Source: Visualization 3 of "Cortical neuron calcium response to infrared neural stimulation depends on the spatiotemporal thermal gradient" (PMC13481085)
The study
The authors heat single cultured rat cortical neurons (E18 Sprague Dawley, 14-28 days in vitro) with a 1470 nm laser focused to a 15 µm spot, vary pulse duration and power, and measure calcium.

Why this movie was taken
It is the example for 5 ms pulses, 35.1 mW, at 1 Hz for one minute. Green is Calbryte-520, a calcium dye that brightens when calcium rises; widefield imaging at 20 Hz, 37 °C. The magenta outline (1) is the measured region over the cell body, 15 µm across; it looks oval, apparently because the picture is stretched sideways. The magenta graph below plots its intensity over 3 min: first minute baseline, second minute laser, third minute after. The paper notes that heating can cause brief downward lensing artifacts. Scale bar 10 µm.

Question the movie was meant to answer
Does calcium in the targeted neuron differ before, during and after the pulses, and if so how?

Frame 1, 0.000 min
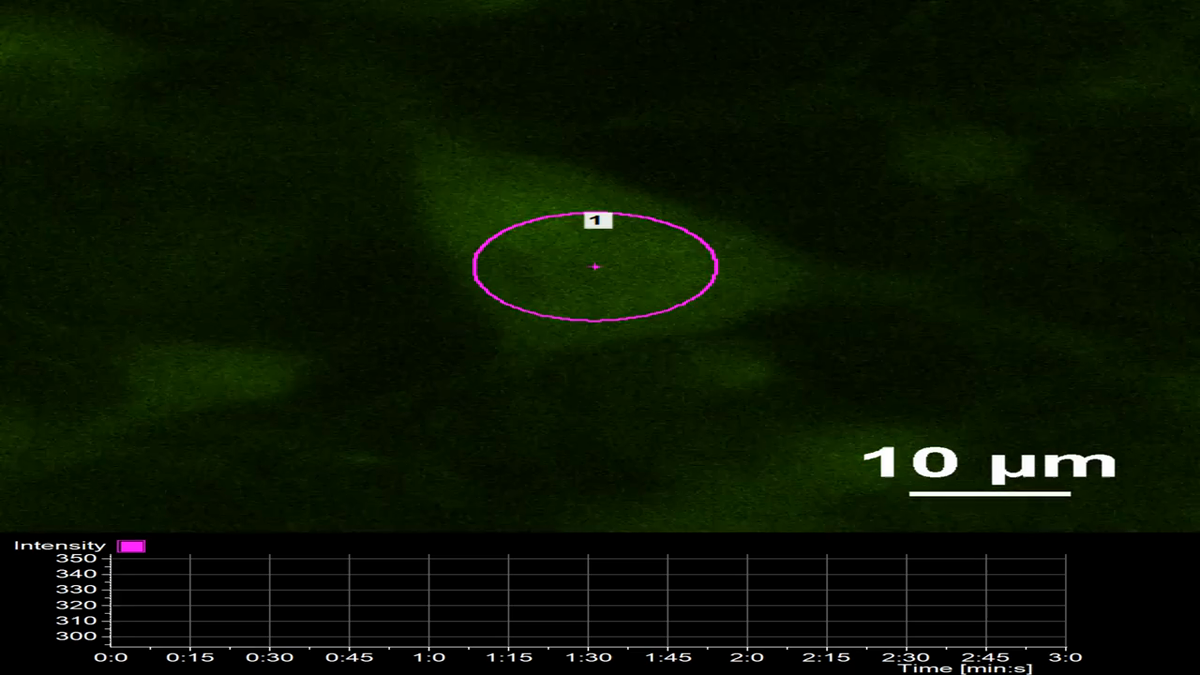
The system is a cortical neuron in a mature culture, where neurons typically have synapses and fire spontaneous bursts. The targeted cell body tapers at its corners into what are probably the bases of its dendrites, and dimmer, blurred bodies around it are probably neighbouring cells, some out of focus.

A resting neuron generally holds cytosolic calcium near 100 nM by pumping it out of the cell and into the endoplasmic reticulum. Action potentials open voltage-gated calcium channels, so calcium rises within milliseconds and clears over about a second or more; Calbryte-520 reports such firing indirectly.

The experiment will probe how brief heating shifts this balance. Water absorbs the 1470 nm light, and in other work such heating has depolarized membranes by changing their capacitance, opened heat-sensitive channels, released stored calcium, or suppressed firing. Each 5 ms pulse is followed by nearly a second of cooling, so responses could be locked to pulses or build up across them.

The neuron is now in the unheated baseline minute. Its dye signal is dim and fairly even across the soma, with no bright hotspot, which fits low resting calcium. One frame cannot show whether it is silent or between bursts, and the intensity trace has not yet begun.

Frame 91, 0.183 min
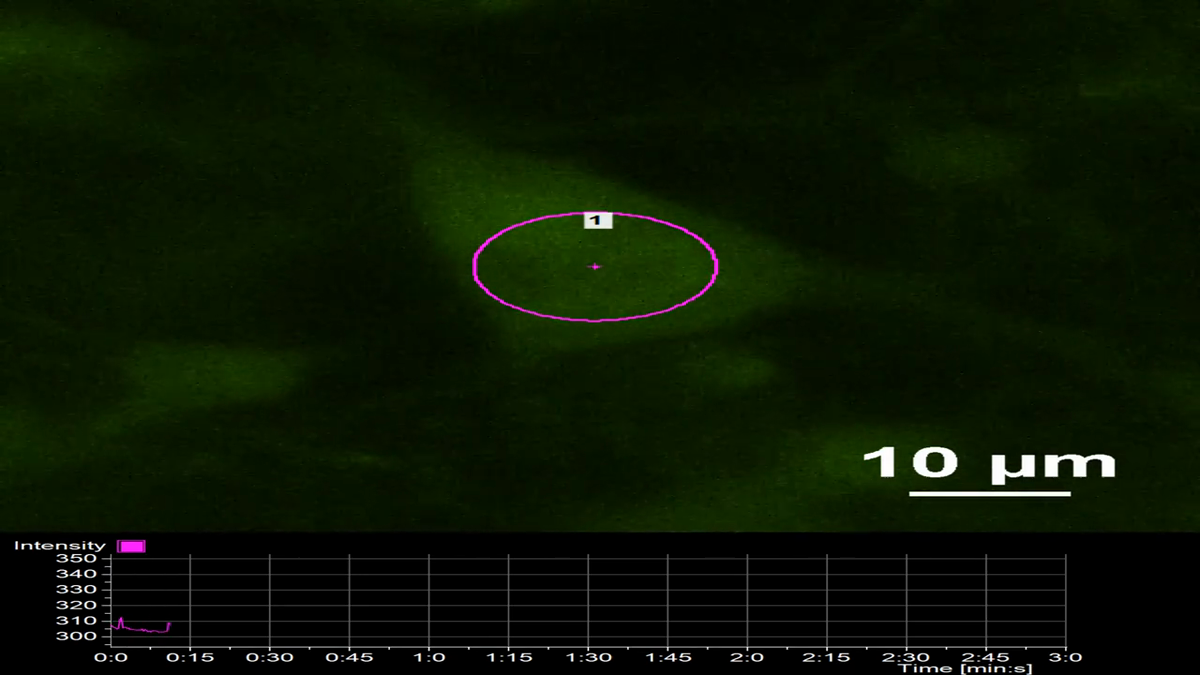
The neuron sits in a network that bursts before any laser pulse, so it was between events, not silent, in the opening frame. Its calcium trace jumps from about 306 to 312 near 2 s, falls back quickly, and then drifts down to about 303. A second abrupt rise, to about 308, begins at roughly 11 s and is still in progress.

Neighbouring bodies and the spaces between them brighten faintly with the soma, so this is probably a network burst: synaptic input drives many cells and neurites to fire together, and calcium enters each through voltage-gated channels before pumps and exchangers clear it. In other cortical cultures, such population bursts dominate activity after the first week (PMC1420316). Because the spaces between cells brighten by about three quarters as much as the soma, out-of-focus neurites supply much of the measured rise, and the neuron's own share is uncertain.

The slow decline between events may be residual calcium clearance or dye bleaching. These events already show that later transients cannot automatically be credited to heating.

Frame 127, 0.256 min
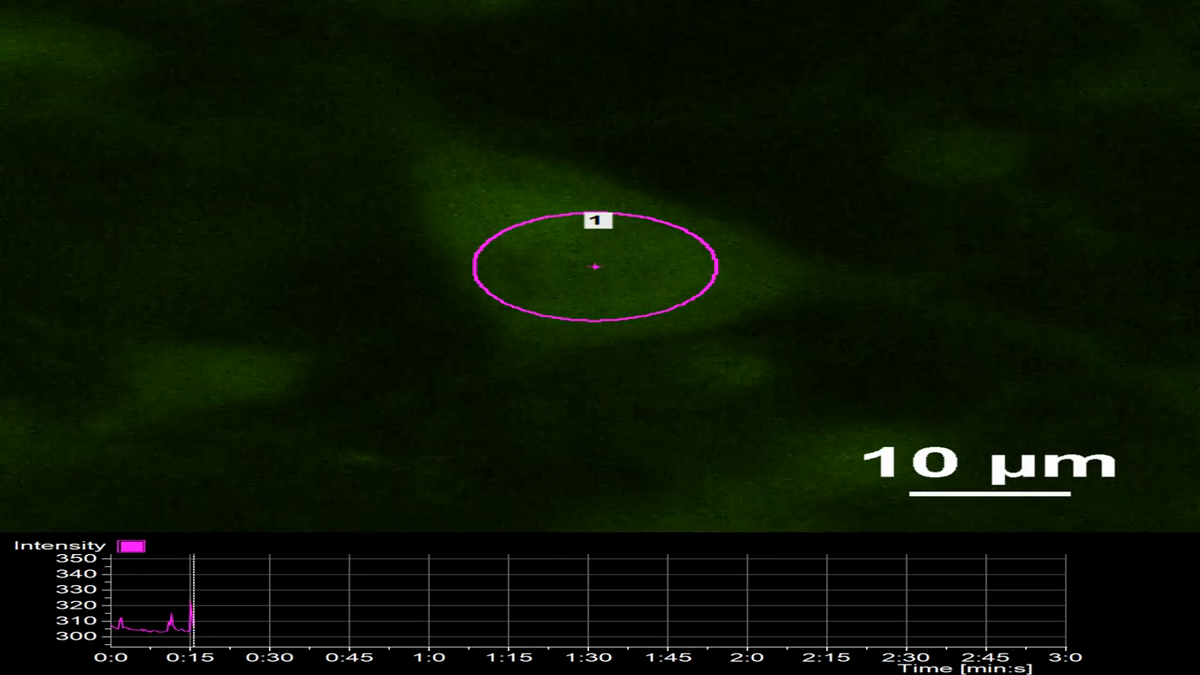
The network bursts again, and the neuron's signal follows, still well before the first laser pulse. The calcium rise that was under way has peaked near 314, after a small shoulder, and returned to about 303-304 within roughly two seconds. A third event follows at about 15 s, climbing steeply to about 320. Both coincide with a brief brightening of the neighbours and of the spaces between them.

The three events rise roughly 6, 11 and 17 counts on the trace. Because calcium cleared almost fully before the third, its height is not simply added onto leftover calcium. The surrounding field did not brighten more at 15 s than at 11 s, however, and these peaks last only a few tenths of a second, so a sparsely plotted trace can catch or miss their tops. The growing heights are therefore weak evidence that the neuron itself fired more each time.

The gap shortened from about 9 s to 4 s, which variable synaptic drive could explain. Any laser effect must be judged against an irregular, shared baseline.

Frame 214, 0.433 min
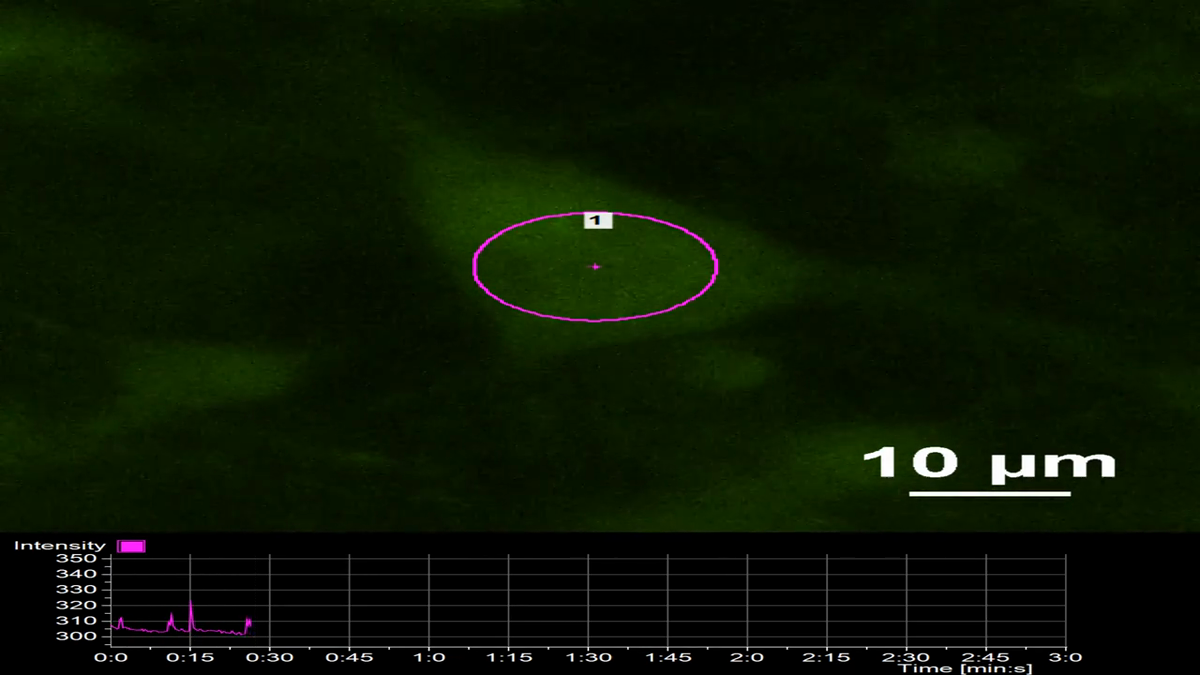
The neuron clears its largest plotted calcium rise so far, stays quiet for about 10 s, then joins another network burst, still without laser heating. The third event topped out near 322, slightly above the earlier reading, and dropped back to about 304 within a second or two. A fourth event begins near 25-26 s and reaches about 311, with a brief dip between two peaks. This may be two closely spaced groups of spikes, like the shouldered second event.

The fourth rise is only about 10 counts on the trace, yet the neighbours and the spaces between cells brighten more than they did at 15 s. Shared synaptic drive that varies from burst to burst fits this, and the gap before it lengthened again, so the apparent build-up over the first three events was irregular.

Between events the trace kept sinking to about 301 through the long quiet gap, and the neighbours and cell-free areas dimmed alongside. That makes dye bleaching likelier than leftover calcium clearing in this one cell, though a small focus change remains possible.

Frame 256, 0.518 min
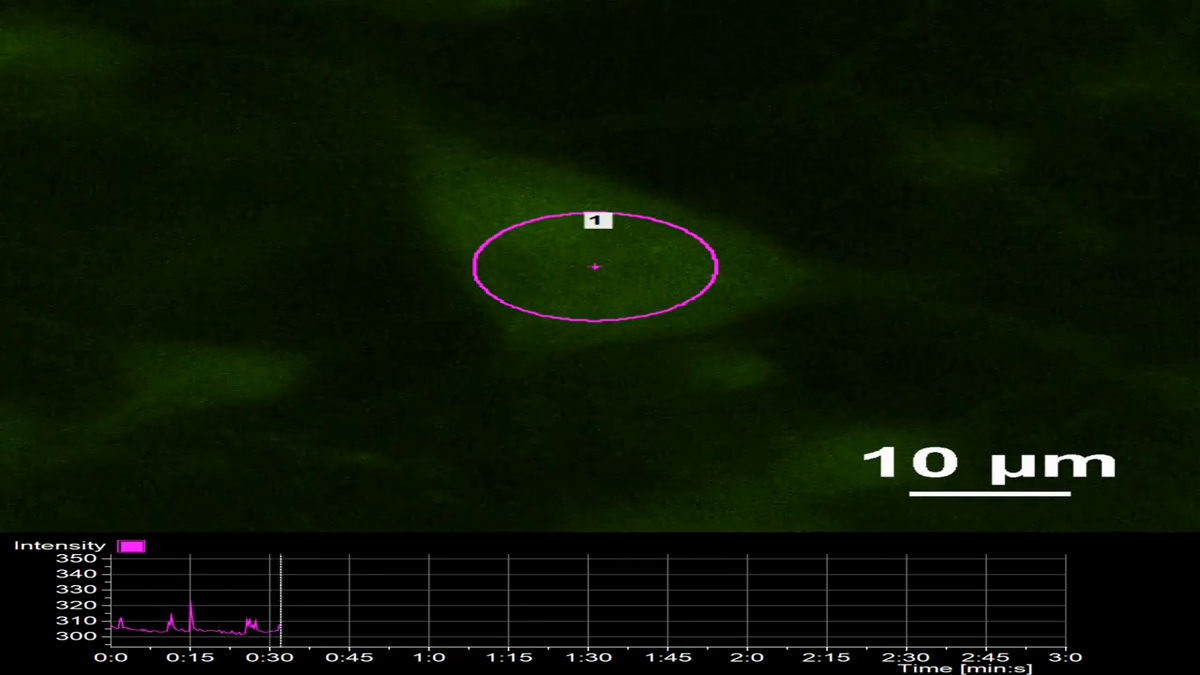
The network turns its fourth event into a cluster and then starts a fifth, still about half a minute before the first laser pulse. After the two peaks near 311, the neuron's calcium rises once more to about 310 before settling near 302-303, so the event lasted roughly 2-3 s. The surrounding field also brightens more than once during it, which fits reverberating synaptic input recruiting many neurites in successive spike groups, each arriving before the previous load was fully cleared.

Unlike the single sharp event at 15 s, this cluster spread its calcium entry over time and peaked lower on the trace, so peak height alone is a poor measure of firing.

After about 3 s of quiet, the whole field flashes again near 31 s, about as strongly as in the cluster, and the soma brightens with it. The trace has turned up only to about 307, probably because its points straddle so brief a peak.

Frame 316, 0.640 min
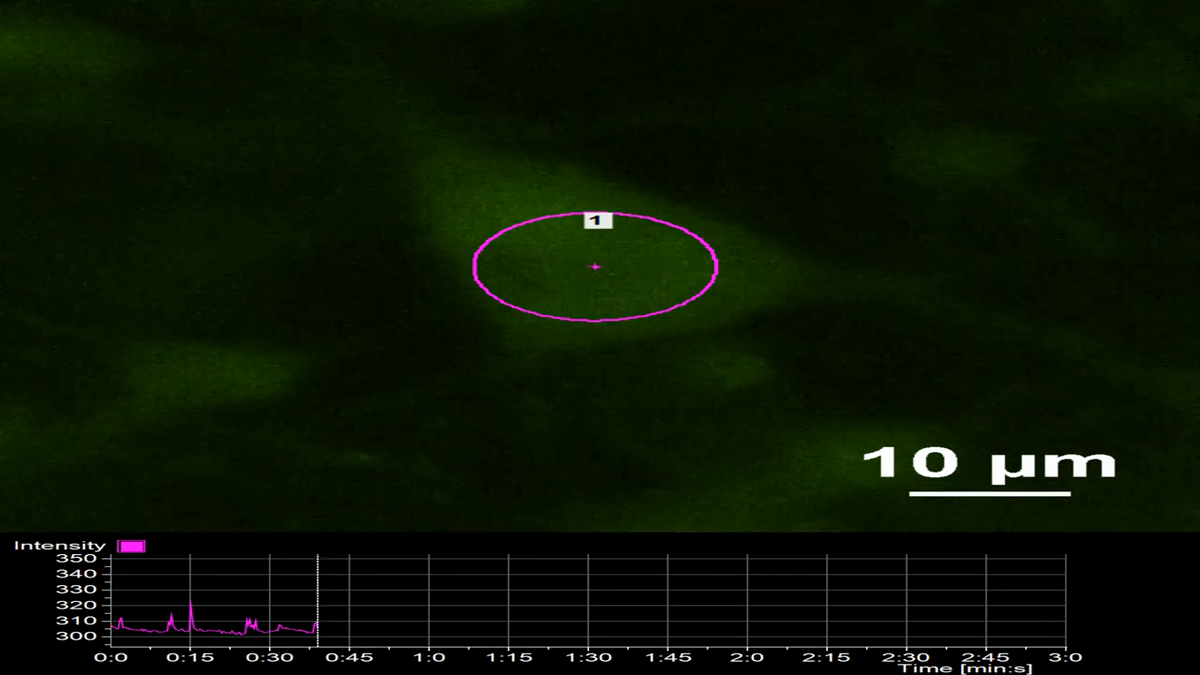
The network fires its strongest burst of the baseline near 38 s, about 20 s before the first laser pulse. For a few tenths of a second the soma, its neighbours and the spaces between them brighten together, more than in any earlier event, and the flash is already fading as the trace registers it. The trace shows only an abrupt step to about 309, so its points probably missed the top. Widespread synaptic drive reaching many cells at once is the likeliest cause, and much of the light gathered over the soma comes from out-of-focus neurites.

The fifth event likewise reads only about 307 on the trace, then eases back to 303-304 over several seconds while the surroundings return at once. That lingering lift, 2-3 counts above the earlier low of about 301, is peculiar to the soma. Bleaching cannot raise the signal, so a little calcium from the closely spaced fourth and fifth events may remain uncleared in this cell.

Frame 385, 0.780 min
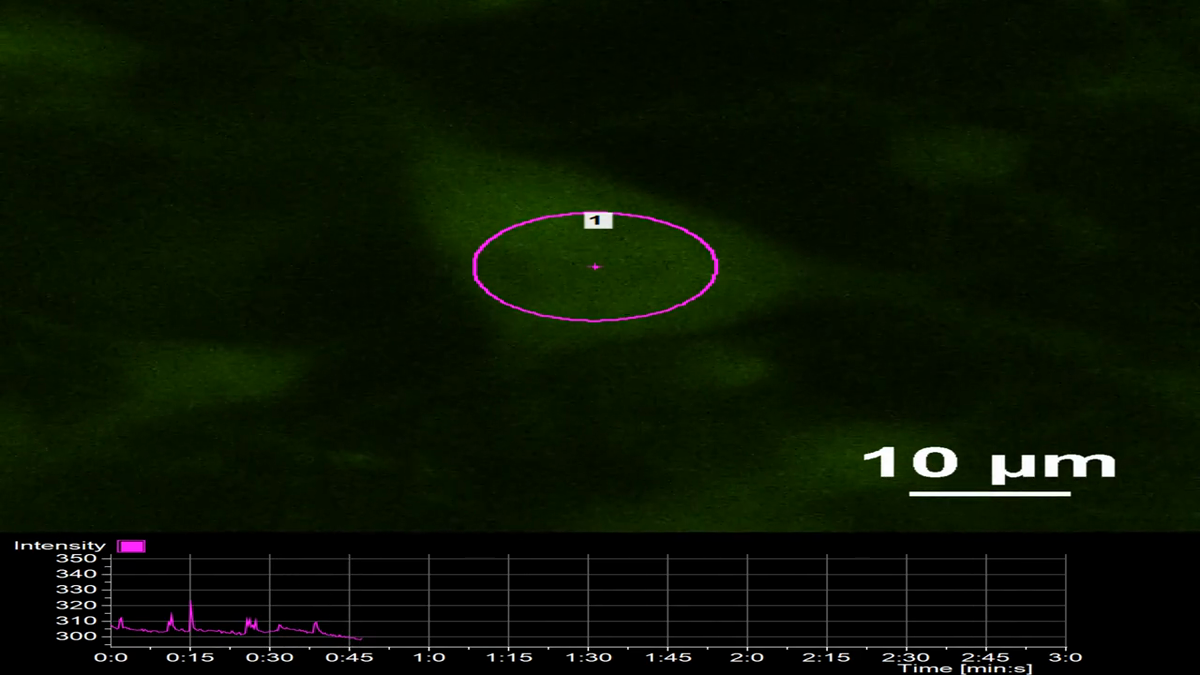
The network has finished its sixth event and gone quiet, with about 13 s left before the first pulse. The neuron's trace topped out near 309 and mostly cleared within about 2 s, as did the shared brightening around it, so pumps and stores are removing calcium normally even after a strong burst.

What follows is a slow slide rather than a flat rest: with no further transients, the signal sinks to about 298, its lowest level so far. The slightly raised level before this event did not last, so clearance of residual calcium may explain the first part. The neighbours and cell-free areas fade by about the same fraction over these seconds, however, so bleaching or a small focus change probably explains most of it.

The falling baseline matters for the test ahead: a further decline during the pulses would not by itself show that heating lowers calcium, and a quiet stretch of this length already occurs without heating.

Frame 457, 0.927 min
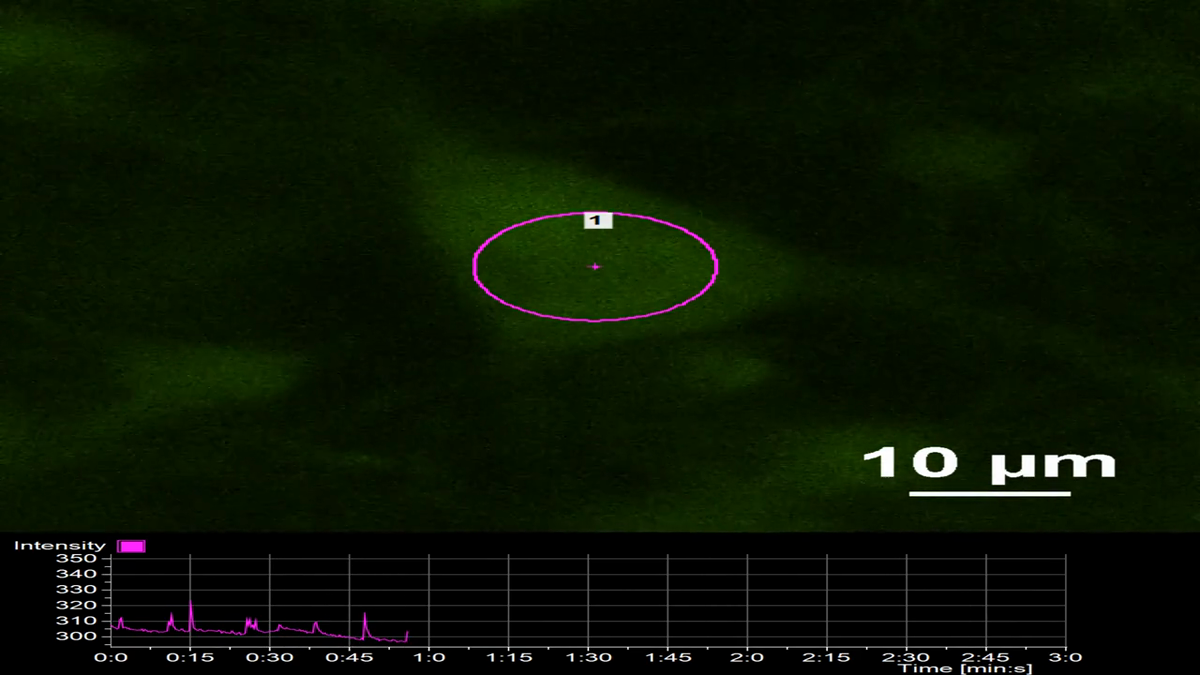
The network breaks its quiet spell with a strong seventh burst and then begins an eighth, both before the first pulse, due in about 4 s. The neuron's signal jumps from about 298 to 315 near 48 s and mostly clears within about 2 s. The neighbours and the spaces between cells brighten by about as much as the soma, so synaptic drive is shared across the field, and the sinking baseline had not reflected a loss of excitability or of the dye's ability to respond.

Afterward the quiet level slips further, to about 297, even though fresh calcium has just entered, and the neighbours fade with it. That favours bleaching or focus drift over slow clearance in this cell.

At about 56 s the trace turns up to about 303 with another, weaker flash of the field, its peak perhaps still to come. With roughly eight network bursts at gaps of 4-10 s, a transient soon after laser onset could be coincidence; locking to the 1 Hz pulses, or a change confined to the heated cell, would be stronger evidence.

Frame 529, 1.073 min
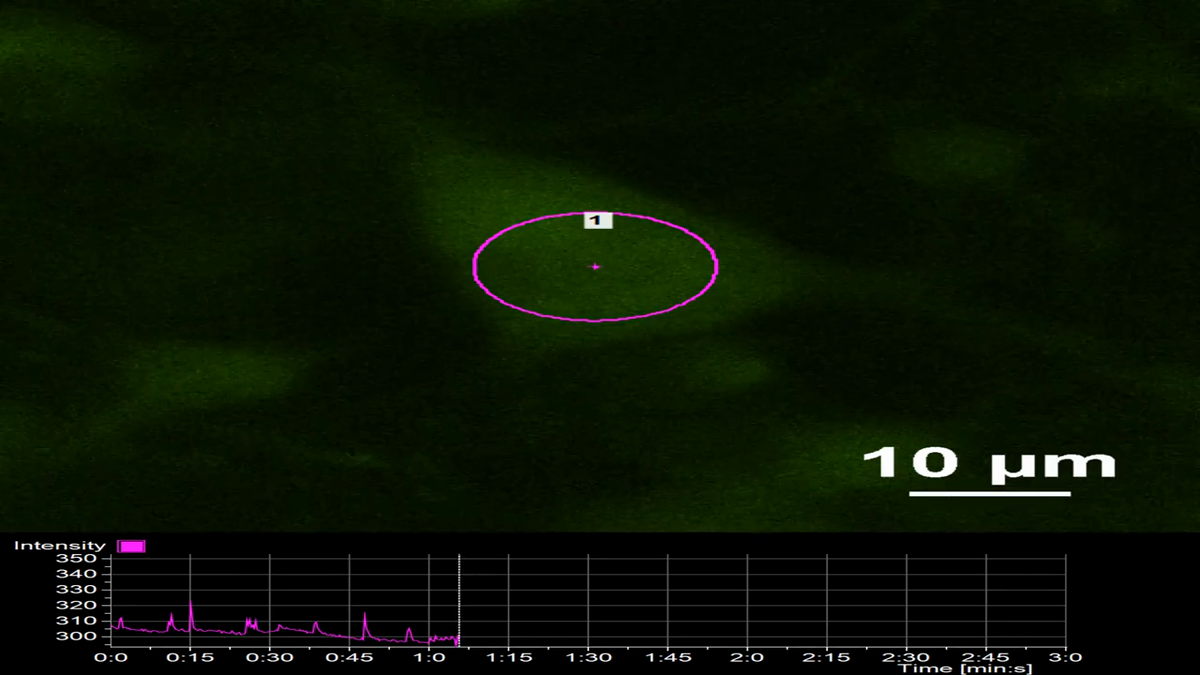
The neuron has entered the laser minute, and its signal turns restless instead of making one large calcium rise. The eighth spontaneous event peaked near 305, about 8 counts up, and cleared to about 296-297 before the pulses were due. From about 60 s the smooth quiet level gives way to a jagged run of small rises to roughly 300-301, ending in a sharp dip to about 294-295.

The onset matches the laser schedule, and no earlier quiet stretch looked like this, so heating is probably involved. Each pulse might admit or release a little calcium, through slight depolarization, heat-sensitive channels or internal stores, with pumps clearing it before the next. The trace is too compressed to confirm 1 Hz locking, however, and a few small spontaneous events remain possible. The downward dip is more likely thermal lensing, or heat dimming the dye, than real calcium loss.

The soma and neighbours show no clear flash, so five or so pulses have not driven a burst-sized response.

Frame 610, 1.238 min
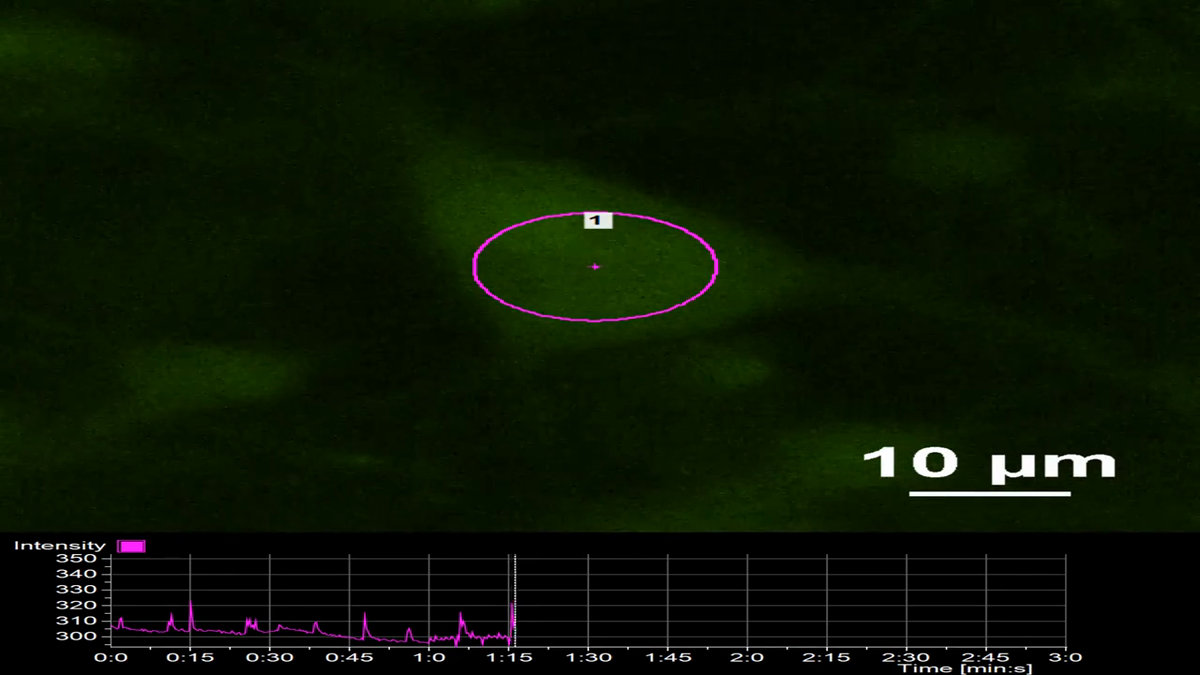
The neuron now shows two burst-sized calcium rises during the laser minute, and both belong to network bursts. Just after the dip in the last note, calcium climbs to about 315 near 66 s, then falls back over about 2-3 s with a slower tail. A second steep rise, to about 321, starts near 75 s and has not yet cleared. In both, the neighbours and the spaces between cells brighten by about as much as the soma, so the spot heating one cell body is an unlikely direct cause, and the pulses are not silencing the culture.

The two bursts lie about 9-10 s apart, within the baseline range, and many pulses pass without one. Synaptic input therefore probably sets their timing.

What is peculiar to the heated cell is smaller. Between bursts its signal jitters around 298-302, slightly above the pre-laser 296-297. The lift appears in the middle of the soma, while the cell's own dendrite base and the neighbours keep fading. That makes background light an unlikely cause and suggests a small local calcium gain, though an optical effect of heating in the spot is not excluded.

